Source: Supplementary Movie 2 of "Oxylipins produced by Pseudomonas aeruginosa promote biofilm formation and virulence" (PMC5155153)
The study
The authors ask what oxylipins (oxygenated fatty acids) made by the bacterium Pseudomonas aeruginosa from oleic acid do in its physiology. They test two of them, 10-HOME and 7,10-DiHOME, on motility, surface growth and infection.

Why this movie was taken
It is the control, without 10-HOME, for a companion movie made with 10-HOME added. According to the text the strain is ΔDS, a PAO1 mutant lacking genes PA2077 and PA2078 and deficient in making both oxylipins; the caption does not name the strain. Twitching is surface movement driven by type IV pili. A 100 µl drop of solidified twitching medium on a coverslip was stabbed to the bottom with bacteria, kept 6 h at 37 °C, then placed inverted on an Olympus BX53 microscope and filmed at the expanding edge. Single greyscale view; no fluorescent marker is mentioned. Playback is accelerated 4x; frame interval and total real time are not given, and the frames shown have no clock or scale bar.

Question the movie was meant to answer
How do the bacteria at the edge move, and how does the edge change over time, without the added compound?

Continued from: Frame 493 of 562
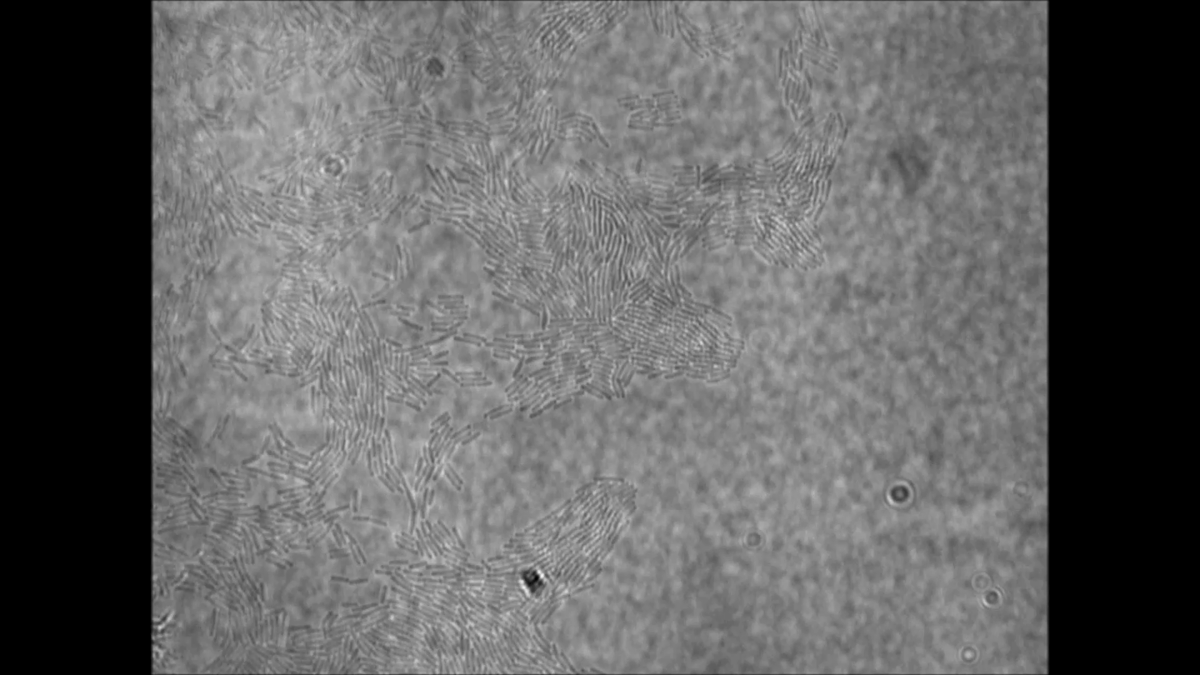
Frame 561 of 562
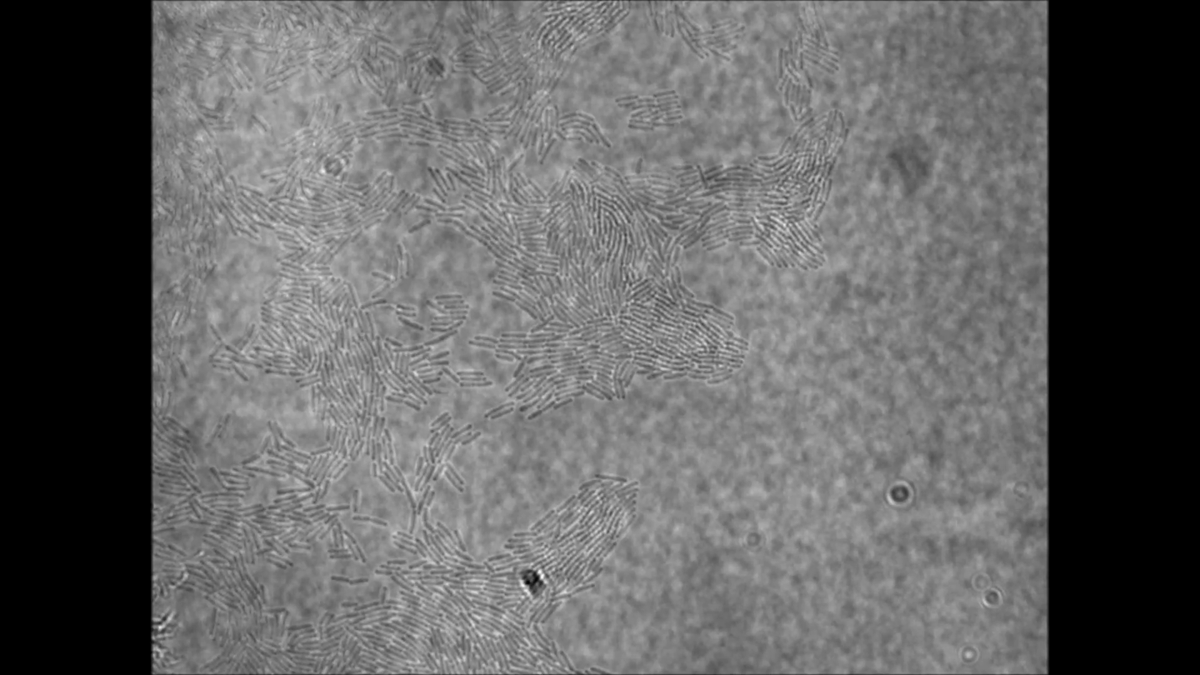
The front keeps creeping as cohesive rafts, and the middle raft leads again, gaining an eighth to a fifth of a cell length along its aligned tip rods, gradually and without a jerk. The lowest raft and the upper fork lobe edge forward only near the detection limit, and the lower lobe holds. Behind the middle raft, rods slide toward it faster than its tip moves, about a fifth of a cell length and locally a third. The rear of the main mass follows, and the gap in the thread behind it widens to much of a cell length. The inner stream slides on. The small island and the lone rods stay put, so this is local motion, not specimen drift.

Sliding of rods past their neighbours, with a rear edge that follows the front, fits pilus pulls passed through cell contacts better than elongation; without a pilus-deficient control the film cannot prove it. As a baseline, it shows that the edge without added 10-HOME advances by about one cell length at most, collectively and unevenly, with no cell escaping alone, while streams behind it move farther. Whether 10-HOME changes this requires the companion movie.

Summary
Twitching at a surface is known to depend on type IV pili, which extend from cell poles, attach and retract. Here *P. aeruginosa* rods form cohesive rafts at the front and branching streams behind, as described for twitching between a surface and solid medium [PMC5253354]. From frames 1 to 561 the lowest and middle rafts gained about one cell length each, the upper fork lobe about two thirds, and the lower lobe about a quarter. The larger motion lay behind the edge. Rods in the main inner stream slid along it by about one cell length, the fastest by more than two, roughly at right angles to the front's advance; the neck of the forked raft and the rear of the main mass also moved forward by about a cell length or more. The lowest raft's core surged most between 161 and 209, and the inner stream between 375 and 445. Bridges behind the main mass parted. Isolated rods stayed put, and a joined pair kept its length to within about 2%. Sliding past neighbours favours traction over growth pressure, although no pili are visible. Vanishing cells near frames 73 and 491 were optical losses; the first came with a shift of the whole layer by about a seventh of a cell length.

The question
The movie answers it partly. Without added 10-HOME, cells at the edge move mainly as flank-to-flank groups, and the edge advances slowly and unevenly, by about one cell length, with no rod breaking away alone, while files of cells stream faster inside the colony. Frames 1, 161, 209, 317, 375, 445 and 561 show this best; the raft layout persists and no new raft forms. Speed cannot be given exactly, because frame interval and scale are missing; if 4x is literal, the whole film probably covers about a minute. In the companion film with 10-HOME, which has the same number of frames, the leading tips gained nearly two cell lengths. One field of each cannot show how typical this is, and pilus dependence is untested.

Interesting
1. Streams flow faster than the edge. Rods slide past slower neighbours and into the rafts, whose tips advance less, so the arriving cells must repack or turn. I am confident of the motion, less of what limits the tip; adhesion or the work of opening new agar may do so. Tracking cells in wild-type, *pilA* and *pilT* strains would test it.

2. The rear flank of the main mass follows its front, and the thin bridges behind it part: the upper bridge and the lower file by frame 251, the remaining thread between 445 and 489. One bridging rod pivots before its link fails. The leading group may pull its followers until contacts give way. Confidence is high for the movement, moderate for the cause. Orientation maps with timed tracking, plus labelled pili, could test it.

3. Isolated rods and the small island barely move, despite free space, while crowded streams flow. They may lack active pili, adhere strongly, sit where the film is too thin, or need neighbours to pull on. I am fairly sure of the stillness on this timescale, unsure why. Longer filming with pilus labelling and altered surface moisture could separate these.

